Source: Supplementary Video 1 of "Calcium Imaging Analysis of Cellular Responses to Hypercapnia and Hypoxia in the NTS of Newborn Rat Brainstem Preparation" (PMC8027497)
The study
The authors isolate the brainstem and spinal cord of newborn rats (P0–P4), cut the medulla transversely at the rostral area postrema, and image calcium in cells of the nucleus of the solitary tract (NTS) while changing CO2, O2 or potassium in the superfusate (25–26°C).

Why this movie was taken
It is the low-potassium test (3 to 0.2 mM), run at the end of an experiment, after the hypercapnic and hypoxic tests, to help sort recorded cells into neurons and astrocytes. It goes with the standard-solution example (no blockers). Cells are loaded with the calcium indicator Oregon Green 488 BAPTA-1 AM, injected just beneath the cut surface; the image is greyscale, brighter when calcium rises. Single field, spinning-disk confocal, 40× objective. Recordings were made every 0.3 s for 5 min, with low potassium applied 30 s after the start; how the movie's 200 frames map onto this is not stated. No clock or scale bar.

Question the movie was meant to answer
Does calcium in individual NTS cells change when potassium is lowered, and if so in which cells, when and for how long?

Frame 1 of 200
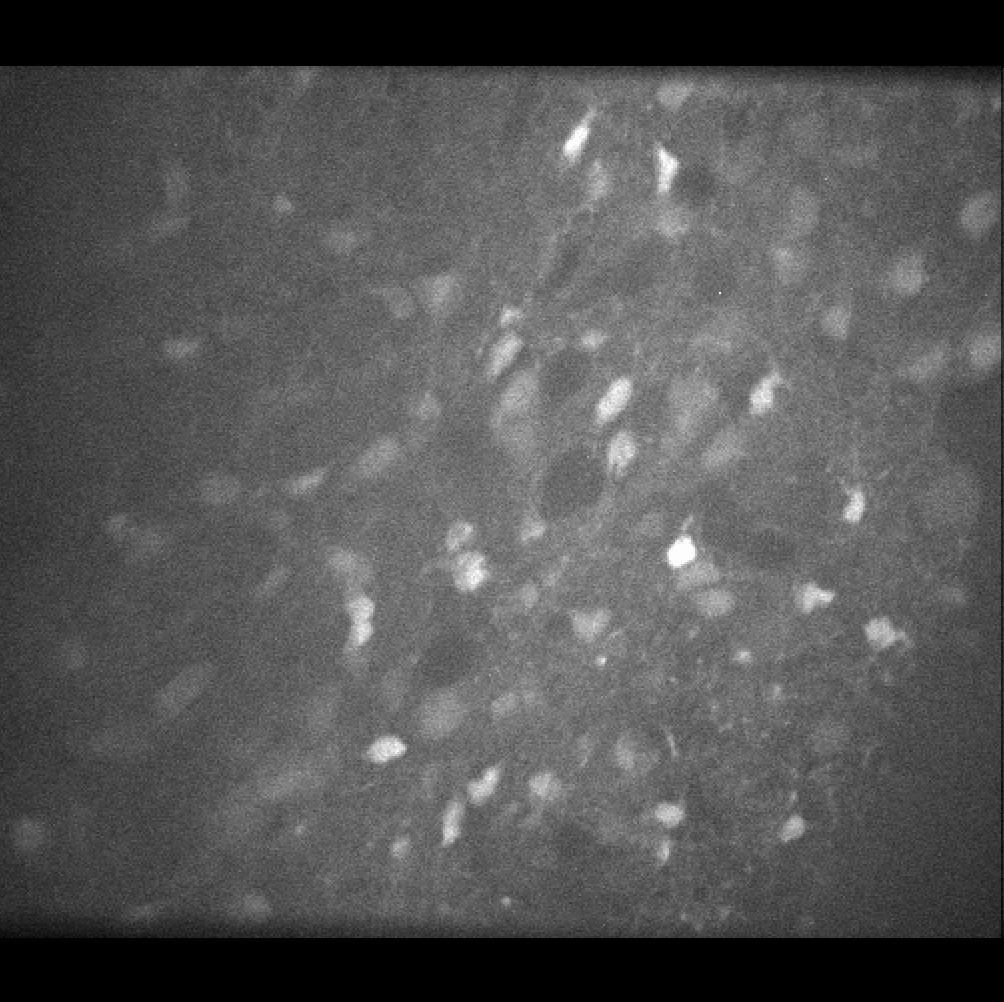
This is the NTS of a newborn rat, the medullary relay where visceral and peripheral chemoreceptor afferents first synapse, and whose own cells may sense CO2 and O2. Neurons carry and integrate these signals. Astrocytes clear potassium and transmitter around them, and their membranes, dominated by potassium conductance, rest near the potassium equilibrium potential. Lowering potassium to 0.2 mM should push that potential far more negative. In hippocampal slices, such a drop raises calcium in astrocytes but not in most neurons, through influx linked to the inward rectifier Kir4.1, so a response here would suggest astrocytic identity.

The cells appear to be at their starting level, probably still in 3 mM potassium if the movie begins with the recording. Many somata have taken up the indicator: small, compact cells are bright, several with a short process and one near saturation, while larger rounded somata are faint. Dark oval profiles are probably unloaded neurons or vessels. Some small bright cells may be astrocytes, but shape cannot settle it. Nor does brightness show which cells are active, because this single-wavelength dye mixes calcium with loading and depth. Each cell must be compared with itself over time.

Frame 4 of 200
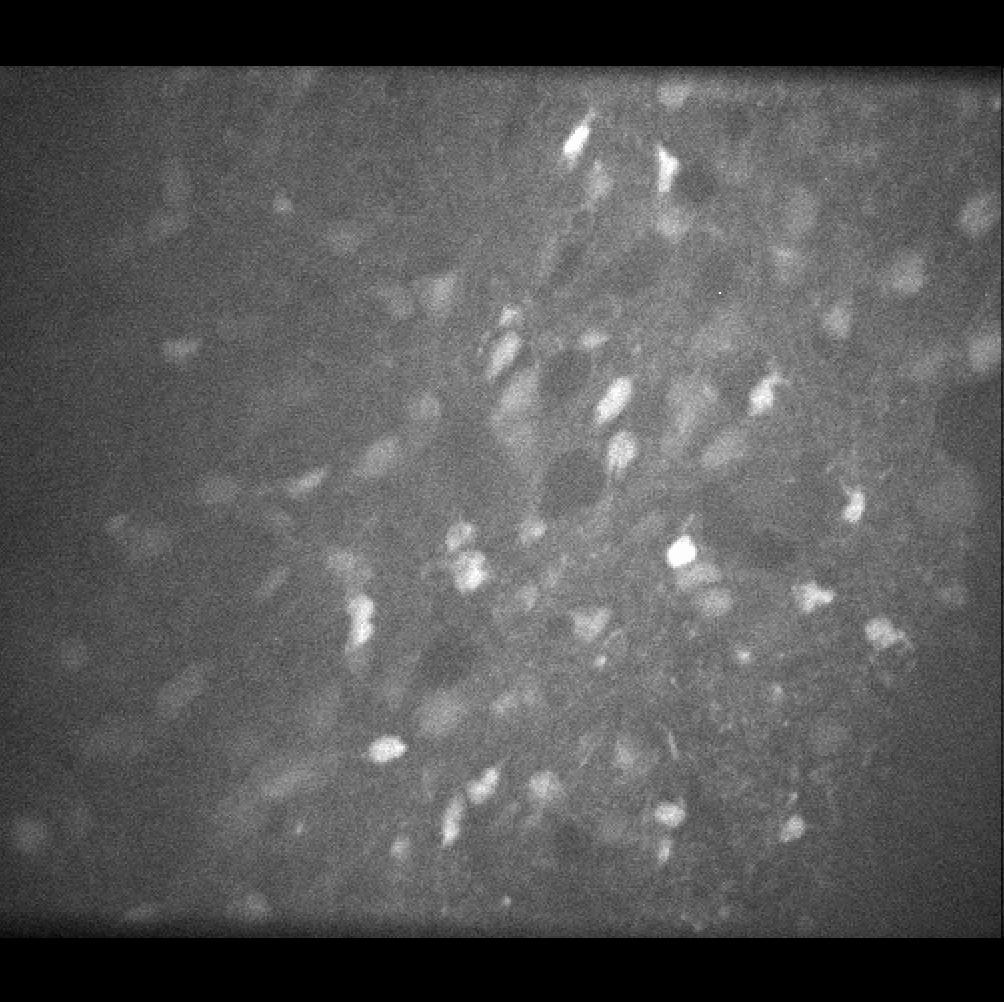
The NTS cells hold their calcium steady: bright compact somata and faint larger ones alike keep their level across these frames, with differences no bigger than the flicker from one frame to the next. If the 200 frames span the whole 5 min, about 4.5 s have passed, and less if they are closer together. Low potassium has then probably not yet reached the tissue, so this is resting behaviour.

No cell shows a spontaneous calcium transient large enough to see. That does not make the neurons silent, since isolated spikes may raise somatic calcium too little to stand out from the noise here, and slow astrocyte oscillations could be missed in so short a window. The one nearly saturated cell is a poor witness, because a further rise in it could be hidden. The unlabelled oval profiles also stay dark, giving no sign of activity either way.

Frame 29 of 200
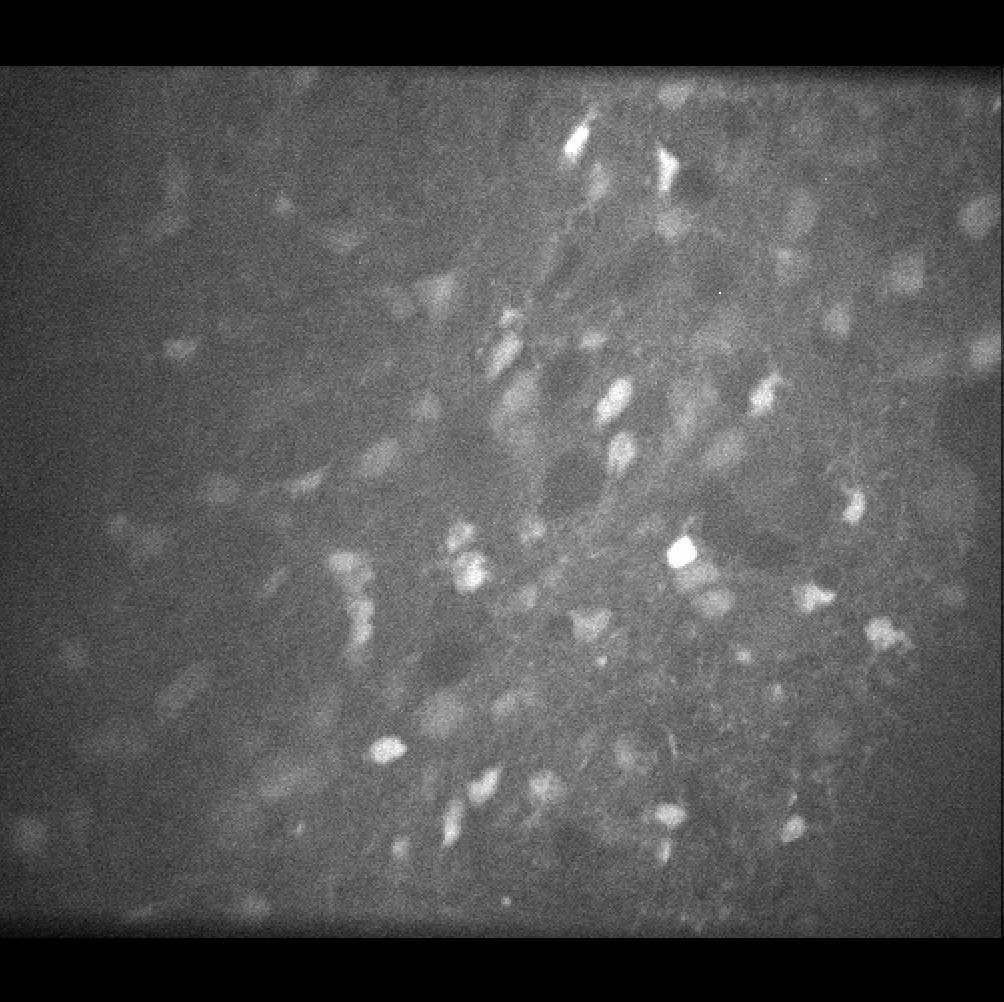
Calcium is already active in at least four NTS cells, while most others stay level. In one touching pair, the lower, elongated cell crests near frame 5 and dims by frame 12, so its brightness at the start was partly a calcium rise. The fainter cell against it brightens from about frame 7, peaks near frame 17 and partly declines, remaining above its starting level at frame 29. The branched bright cell beyond the short-processed one rises and falls around frames 14–16, and a faint soma farther toward the field edge flares for about six frames near frame 12.

If the frames span the full recording, low potassium was applied near frame 20, after these rises began, so they are probably spontaneous. In preBötzinger slices from neonatal mice, up to a fifth of astrocytes show spontaneous calcium fluctuations (PMC3198395), but a neuron firing a burst could look similar. The pair's staggered timing could reflect signalling or coincidence. A focus shift is unlikely, since adjacent cells keep their level. No population-wide response is visible yet, perhaps because the solution is still exchanging.

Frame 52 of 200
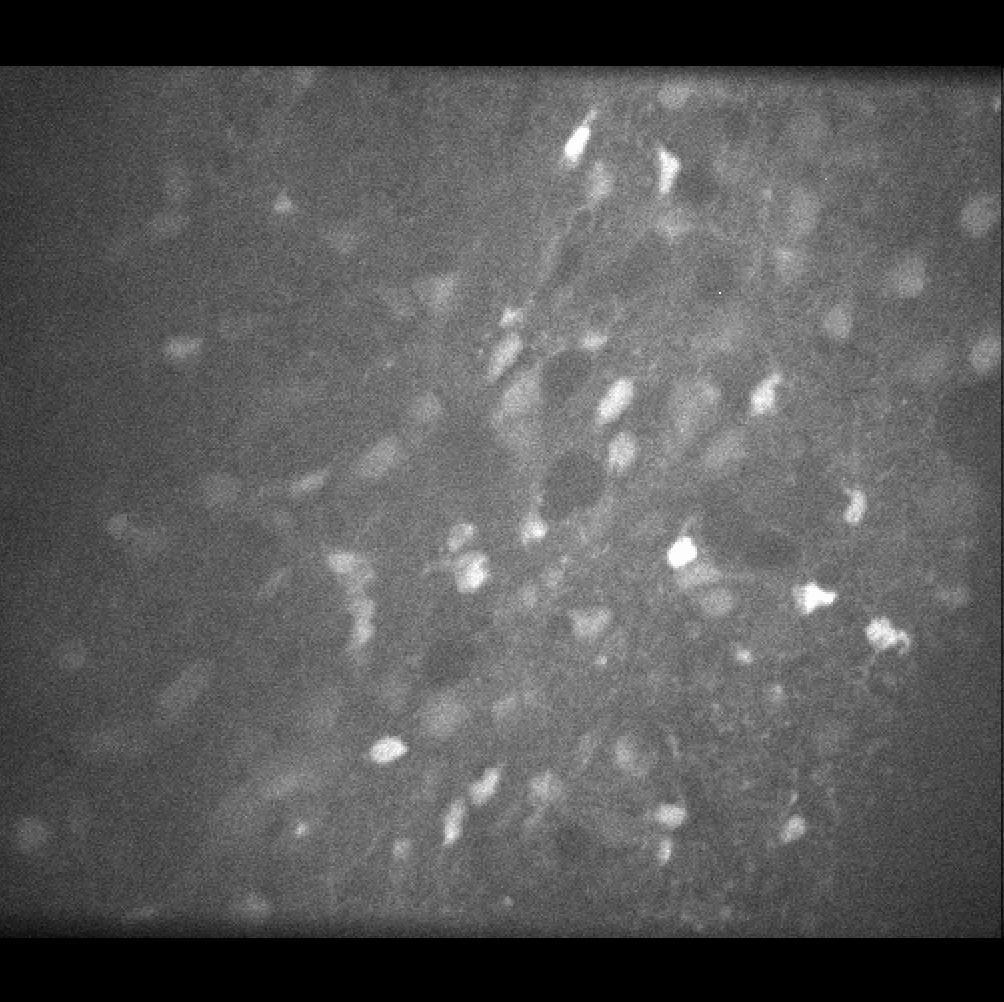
Calcium is now beginning to rise in a scattered subset of NTS cells, probably the first of those that respond to low potassium. Most hold level until about frame 44. A small cell in the sparsely labelled region is brighter by frame 48. By frame 52 the compact, short-processed cell beyond the nearly saturated one has brightened sharply, as has a small soma beside a dark oval profile. The branched neighbour of the first of these is a less clean responder: it had risen around frame 14, rose again near frame 32 and now rises a third time. The upper cell of the touching pair also rises again, so cells active before the switch contribute to this recruitment.

If the movie spans the recording, the new onsets come some 40–50 s after the switch, a plausible delay for potassium to wash out of the tissue. Larger, faint somata show no comparable rise. That pattern fits astrocytes, in which hyperpolarisation would favour calcium entry rather than open the voltage-gated channels neurons use. The tissue also starts a slow drift at about this time, yet nearby bright cells stay level, so movement cannot explain the sharp rises.

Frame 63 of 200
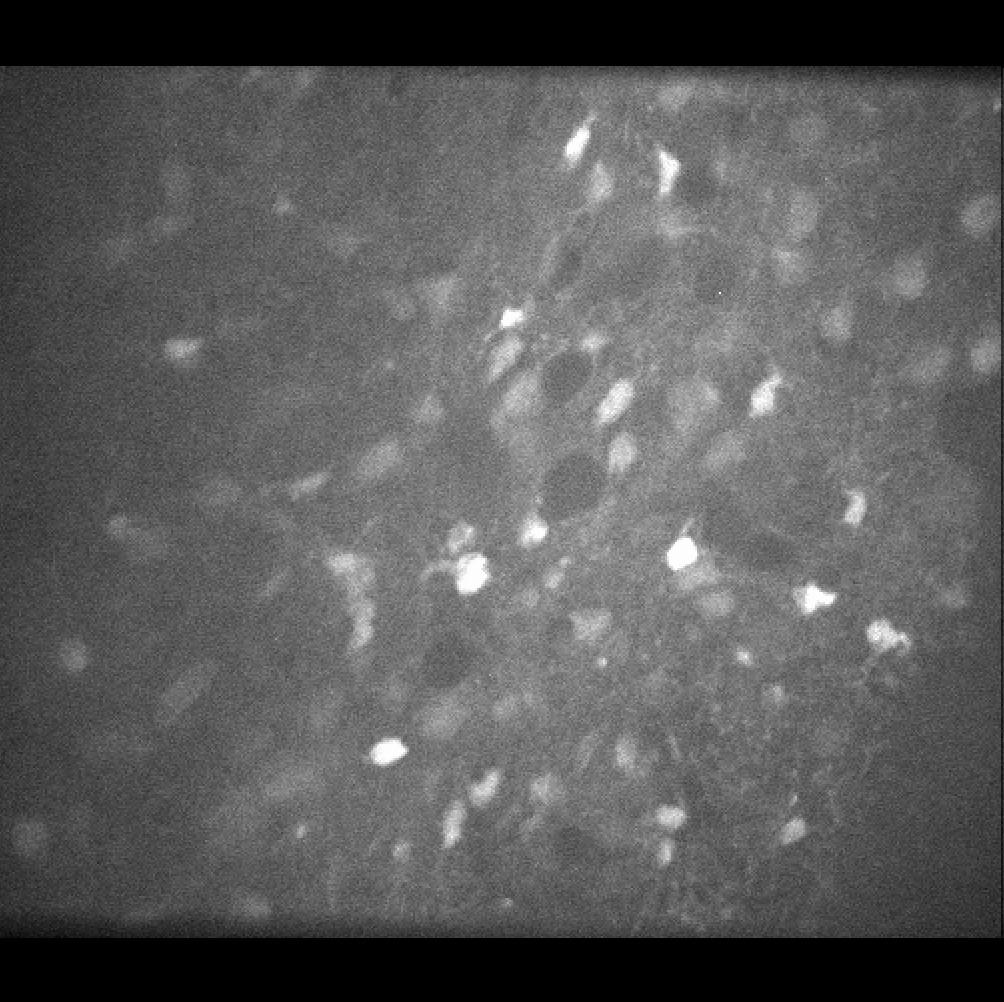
More NTS cells are joining the calcium response, each on its own schedule. The compact cell with a curved process rises between frames 52 and 57 and stays high, while the cell touching it barely changes, which argues against a focus shift. A bright oval soma toward the lower part of the cell-rich region rises strongly at the same time. Both now reach the top of the display range, so any further change in them could be hidden. A faint, isolated rounded soma brightens by frame 59, and a small cell bordering an elongated soma rises abruptly near frame 60, as does another isolated cell. Meanwhile the small early responder in the sparsely labelled region falls back, so its rise lasted only about 12 s if the movie spans the recording.

These responders are scattered, with no front passing between neighbours, so a travelling wave is unlikely. Uneven potassium washout and differing Kir4.1 levels could stagger the onsets. Growing recruitment strengthens the low-potassium reading and is consistent with astrocytes, as most larger somata remain level. However, 0.2 mM potassium would also slow the sodium pump, and the resulting sodium load could raise calcium through sodium–calcium exchange, possibly in neurons too.

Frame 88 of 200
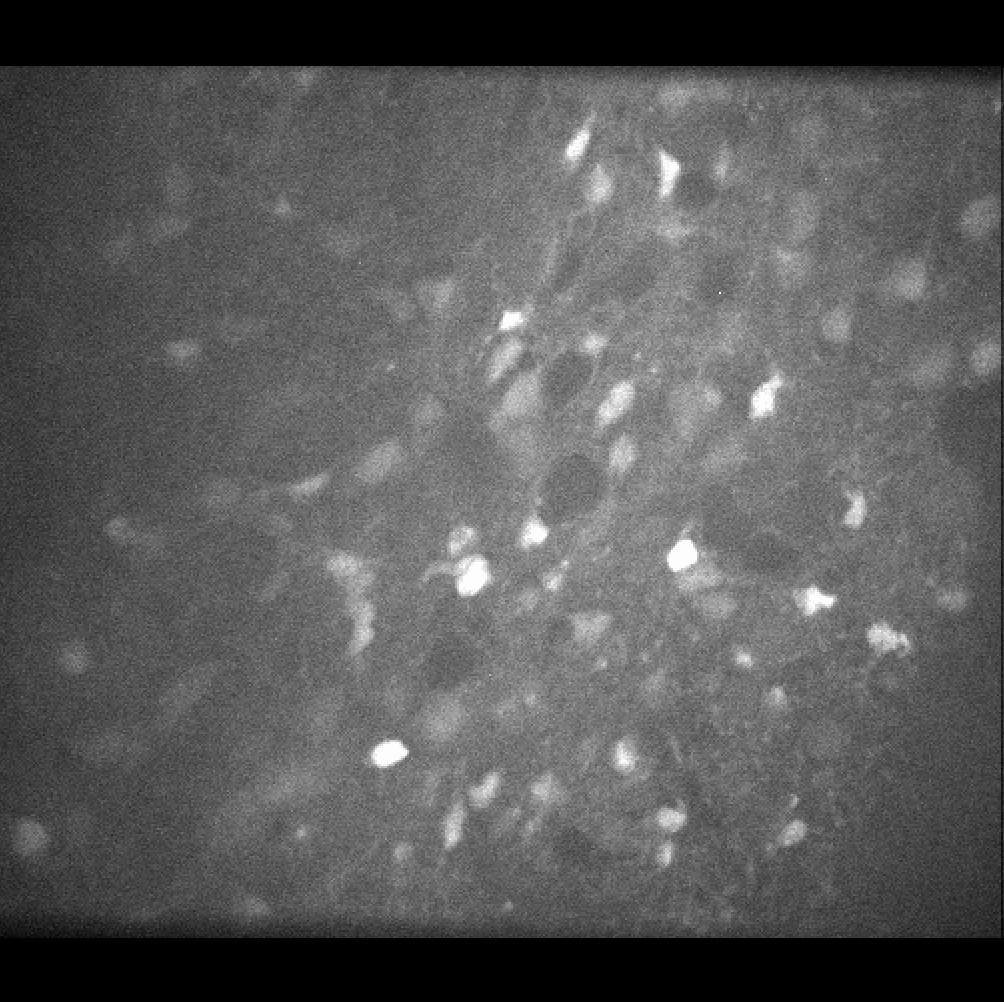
The calcium response is now a turnover: new NTS cells join, some recover, and others lose signal. A compact soma in the cluster of small cells brightens by frame 67 and remains high at frame 88. Its fainter neighbour follows by frame 71, together with short strands that are probably its processes, then fades by about frame 84. The branched cell beyond the large pale soma rises near frame 67, and the rounded soma below the upper elongated cell takes a first, partial step up near frame 68. The soma capping the upper central dark oval flares only around frames 73–78. The isolated cell that rose near frame 60 is back at its starting level by frame 88, when a rounded soma at the sparsely labelled edge starts to rise.

If the movie spans the recording, the brief rises last about 8–20 s while low potassium presumably continues, so clearance catches up, entry weakens, or stores release in pulses. From about frame 40, several other compact somata have been fading steadily. Hyperpolarised neurons admitting less calcium would do this, but so would bleaching or the slow tissue drift. Most larger somata show no clear rise, still favouring astrocytes.

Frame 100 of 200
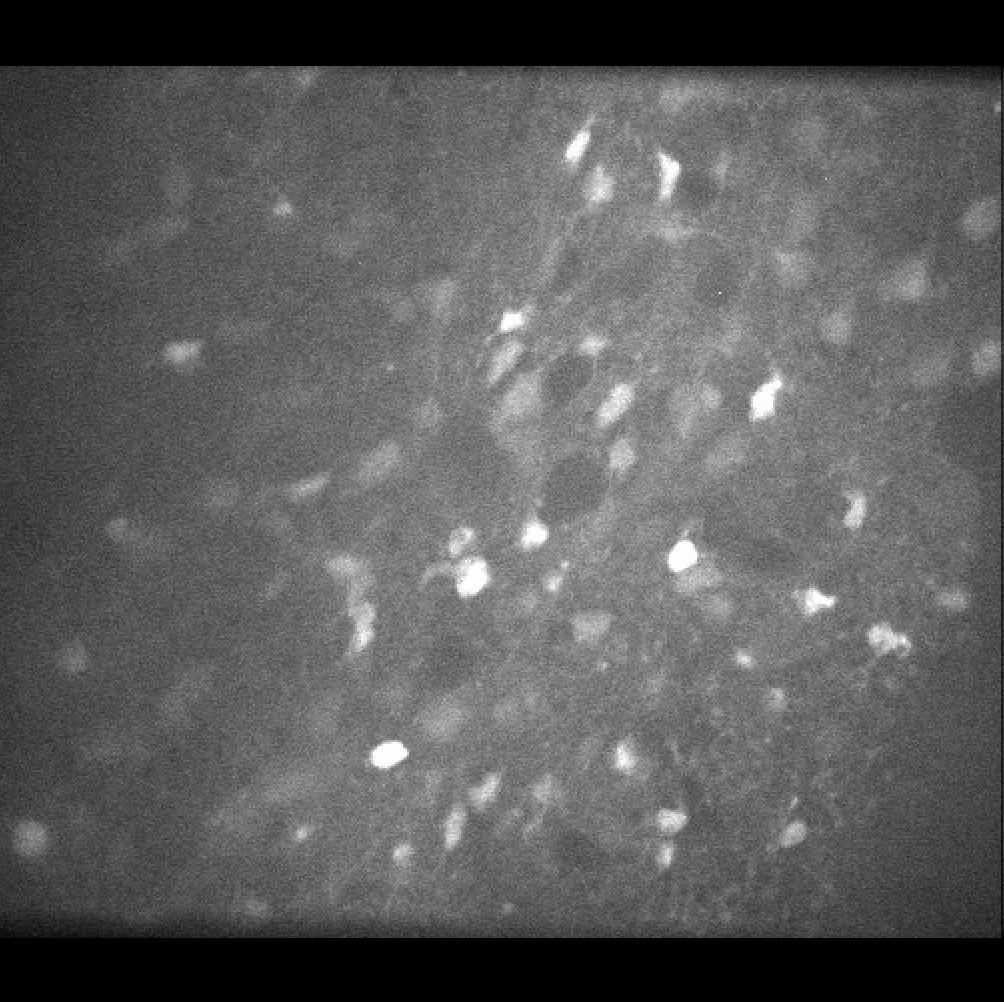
Several NTS cells that had recovered now raise their calcium a second time. The isolated compact cell in the sparsely labelled region that rose near frame 60 is back at its starting level through frame 94, then rises again from about frame 95, higher than before, and shows a short process-like extension by frame 100. The small cell that was the first responder there repeats its rise near frame 90, and the lower, elongated cell of the touching pair has a new transient peaking near frames 94–98. New activity also appears: a small cell near the lower edge rises near frame 98, and the rounded soma at the sparse edge reaches its peak.

If the movie spans the recording, this is nearly two minutes after the switch. Repeated rises under presumably unchanged low potassium are hard to explain by washout or by one steady entry current. They fit pulses of store release, perhaps promoted by entry, or continuing spontaneous activity. The cell with the curved process and the compact soma in the small-cell cluster stay high, so sustained and repeating responses coexist. The larger faint somata still show no clear rise.

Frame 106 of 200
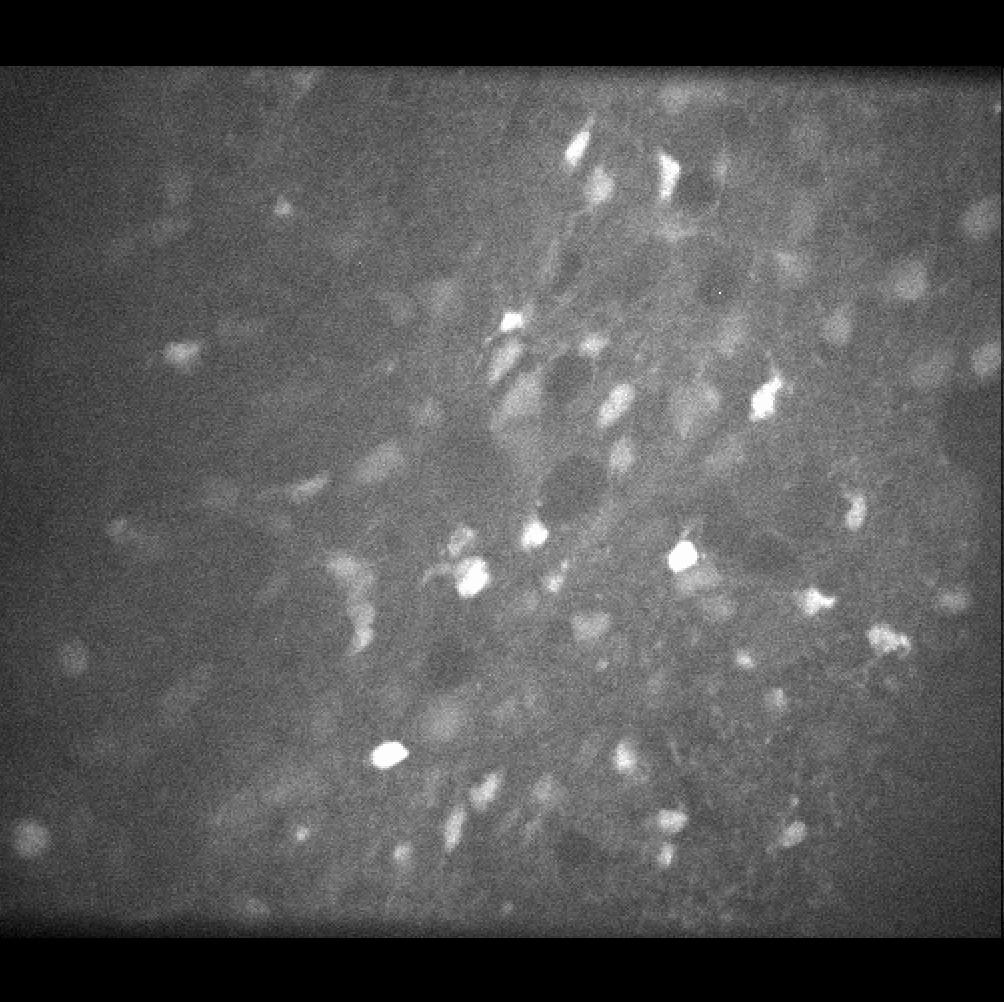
Some NTS cells are now recovering while others reach a plateau, with no clear new responder. The lower, elongated cell of the touching pair loses most of its latest calcium rise between frames 100 and 106, while the cell above it keeps its level, so this is a single-cell recovery rather than movement. The cell touching the one with the curved process also falls. The repeating cell in the sparsely labelled region, still rising at frame 100, levels off and stays high.

The cell with the curved process remains bright, but it reaches the top of the display range, so its plateau only shows that calcium has not fallen far. If the movie spans the recording, this is about 9 s. Neighbours behaving so differently in the same solution suggests that each cell's own entry, stores and clearance set its time course. The large pale soma, whose tapering outline would suit a neuron, keeps the same level and gives no evidence of a calcium rise.

